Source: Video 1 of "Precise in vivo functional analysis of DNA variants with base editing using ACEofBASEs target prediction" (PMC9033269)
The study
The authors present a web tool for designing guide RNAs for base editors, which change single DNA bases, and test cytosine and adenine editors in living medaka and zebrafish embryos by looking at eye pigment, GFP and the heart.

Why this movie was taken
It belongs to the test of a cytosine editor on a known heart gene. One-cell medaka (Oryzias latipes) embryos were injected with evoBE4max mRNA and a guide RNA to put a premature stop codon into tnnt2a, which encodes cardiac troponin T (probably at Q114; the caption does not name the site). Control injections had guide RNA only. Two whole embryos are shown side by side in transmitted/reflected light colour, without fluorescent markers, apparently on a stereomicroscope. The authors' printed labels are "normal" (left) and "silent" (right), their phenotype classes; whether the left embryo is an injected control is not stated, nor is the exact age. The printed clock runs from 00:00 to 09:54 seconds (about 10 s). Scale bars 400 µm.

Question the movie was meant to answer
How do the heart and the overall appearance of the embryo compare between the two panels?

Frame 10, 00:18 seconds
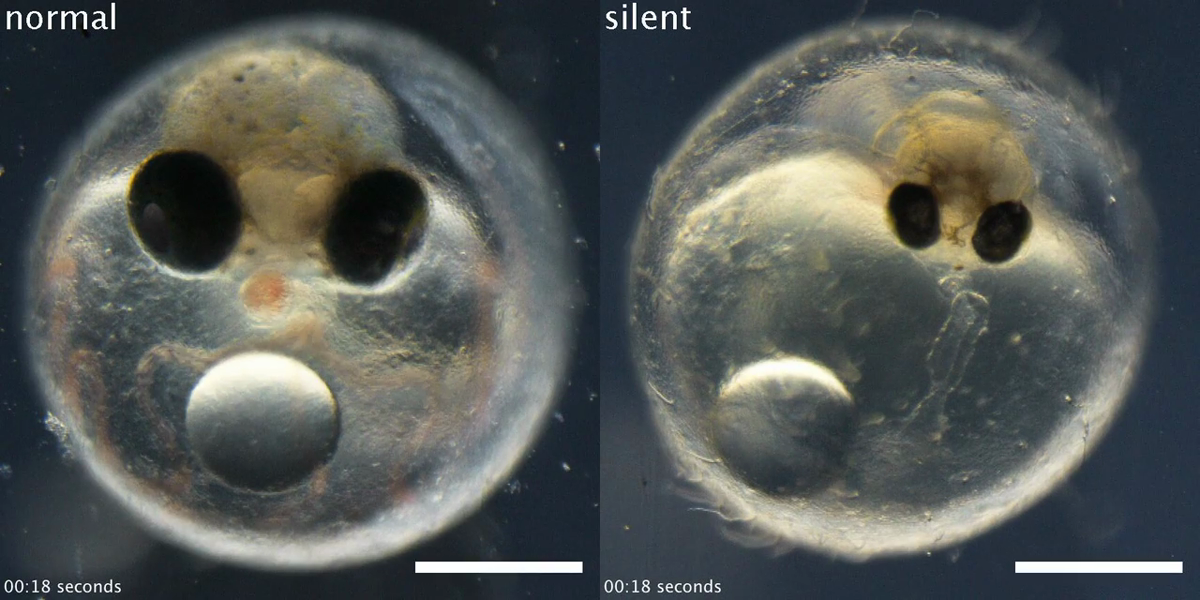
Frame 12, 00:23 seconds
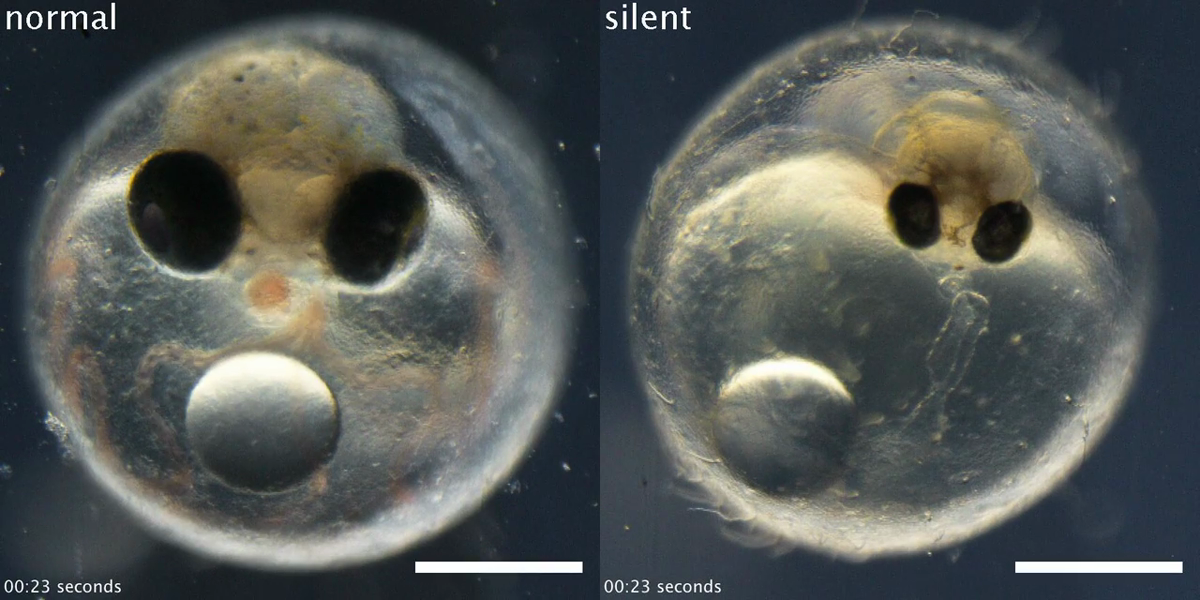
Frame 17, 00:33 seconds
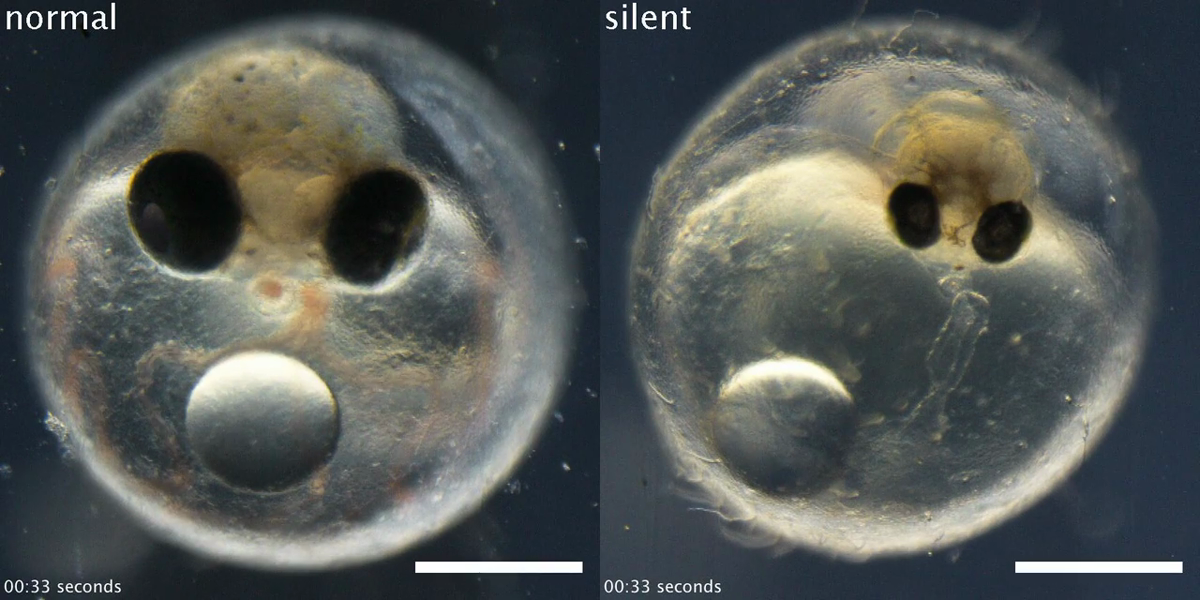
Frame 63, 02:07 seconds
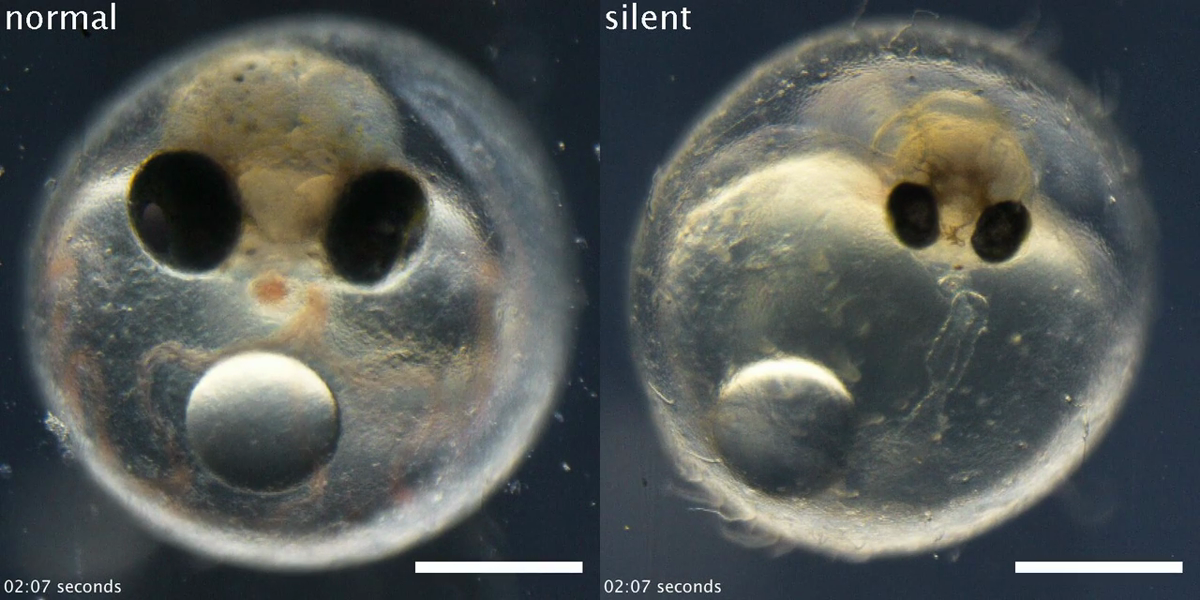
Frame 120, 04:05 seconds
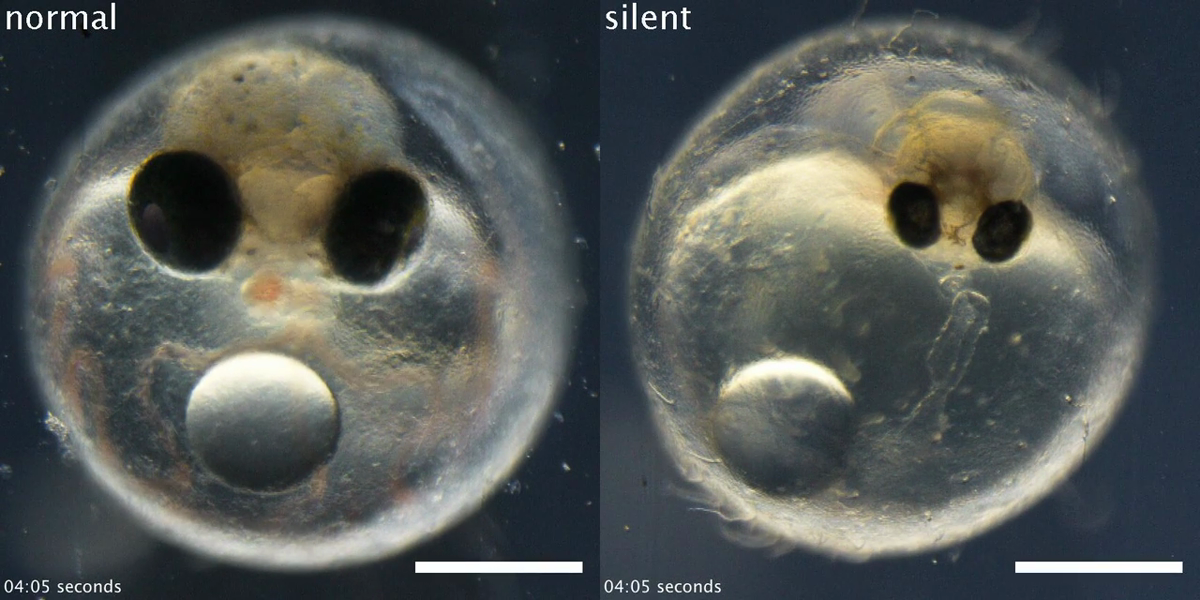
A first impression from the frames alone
The 'silent' heart makes small rhythmic twitches that move no blood. The notes record about 20 brief wall shifts of about 2 µm, roughly 0.50 s apart, with the nearby yolk and both inflow arms still. They are too small to see in the contact sheets. The period differs from the normal heart's 0.55 s, so image crosstalk from the other panel is unlikely. Established: troponin T lets calcium switch on actin-myosin shortening, and stopped zebrafish tnnt2a hearts can still carry calcium waves. Inference: the heart is still paced but almost without force, perhaps because editing is mosaic or a little troponin T remains. The class 'silent' would then mean no pumping rather than no beat. One caution is that a half-second period is close to common video keyframe spacings, and the shifts are near the resolution limit.

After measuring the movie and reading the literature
A "silent" fish heart still twitches faintly
In the one movie chosen to show a stopped medaka heart after gene editing, the atrium and one inflow vessel still twitch about twice a second, by under two thousandths of a millimetre, while the small ventricle shows no detectable beat.

What cannot be tested here comes first. There is one silent embryo, its genotype is not given, and neither calcium, troponin T nor a myosin inhibitor was examined. The cause is therefore inference; the motion is measured.

The right-hand embryo was chosen to show a heart stopped by a stop codon in cardiac troponin T. Its heart is pale, straight and apparently motionless. After removing repeated frames (128 distinct images), the long tube twitches 20 times in about 9.9 s, every 0.506 s, while the normal heart beats 18 times. The average stroke is 1.5-1.6 um at mid tube, against about 0.1 um in yolk and chorion.

Figure 5b labels this tube the atrium and the small ring above it the ventricle. The twitch repeats between movie halves in 6 of 6 atrium and inflow regions, but not in the ventricle or in 3 of 3 control regions. The claim is thus atrial, not whole-heart. A very weak ventricular beat below detection is not excluded.

Compression is the main worry, because the period is near 15 file frames and early peak picks cluster in that cycle. Against it, the motion is confined to the heart, opposite walls move in opposed phase, and the fitted period is 14.86 +/- 0.025 frames. The real keyframes could not be read. A second rhythm, near 0.115 cycles per image, affects head and right side and remains unexplained; it supplied 5 of the 9 best tiles in a blind test. Its frequency is not the tube's.

The left inflow arm moves first, the junction about 70 ms later and the atrium about 70 ms after that. The first reader called both arms still; one is not. The direction matches calcium waves in arrested zebrafish tnnt2a mutants. The atrium then moves nearly together, so part may be pulled passively. No red blood is seen in it.

The simplest reading is paced atrial muscle with almost no force. Stop-codon editing averaged 85.9%, so leftover troponin T is plausible; but silent embryos were prevalently homozygous and F1 Q114X embryos were scored silent in 5 of 5.

The paper calls this class non-contractile and draws no stroke; I found no mention of residual motion. Weak beating with partial tnnt2a loss is known in zebrafish. What is left as new is small: this published example of a non-contractile heart is not fully still. Fast filming of genotyped F1 hearts, with a calcium reporter and a myosin inhibitor, would settle the cause.

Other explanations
1. Codec or resampling artefact (about 0.04). For: period near 15 file frames, sub-pixel strokes, peaks clustered in the 15-frame cycle. Against: confined to atrium and inflow, harmonics, opposite-wall phase, ordered delay, fitted period about 5 standard errors from 15, no such signal in yolk.
2. Crosstalk from the normal panel (<0.01). Against: 20 versus 18 beats, correlation -0.05.
3. Whole-embryo motion or vibration (about 0.04). For: an unexplained rhythm near 0.115 cycles/image at head, eye edges and right side. Against: different frequency; yolk, chorion and eye lack the tube's.
4. Only the inflow and lower atrium contract and pull the rest passively (about 0.4; compatible with the main reading). For: low, mid and upper atrium move within about 16 ms. Against: large internal wall motion in mid tube. Frame rate too low to decide.
5. Force in fully edited muscle, through another troponin T or troponin-independent myosin activity (about 0.25). Not tested.
6. Developmental delay alone (about 0.15). For: small eyes, unlooped tube; retardation reported in this class. Against: does not by itself explain micron strokes at near-normal rate.

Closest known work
Nearest: PMC3825550 (opened, passages): zebrafish tnnt2a morphants have weak or non-beating hearts, correlated with the dose received. Same: weak beating when troponin T is reduced. Left as new: a micron-scale atrial twitch in a medaka heart published as the example of non-contractile.
PMC10801847 (opened, passages): zebrafish Tnnt2a degron hearts "still partially contract". Differs: engineered protein degradation.
PMC6918781 (opened): arrested zebrafish tnnt2a mutant hearts carry venous-to-arterial calcium waves. Same direction; differs: calcium, hearts called completely arrested.
PMC11118826 (opened, passages): tnnt2a morphants keep calcium transients, slower and with AV block; contraction called abolished.
PMC5747520 (opened, passages): tnnt2a morphants chosen for absence of contractions under a stereomicroscope; does not report micron motion.
PMC2441440 (opened, passages): mouse Tnnt2 nulls called noncontractile.
Meyer 2020 (medaka crispants) and Sehnert 2002, cited by the source, were not read, so a report of residual motion there is not excluded.

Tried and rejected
Codec locking, panel crosstalk and whole-embryo motion were tested and do not explain the tube rhythm. One-wall peak picking found only 17 twitches; the multi-region template found 20. The blind tile test also picked up a rhythm near 0.115 cycles/image outside the heart, so periodic pixels alone do not prove a beat. My first label "bulbus" was wrong against Figure 5b: that ring is marked ventricle. Conduction within the atrium could not be resolved.

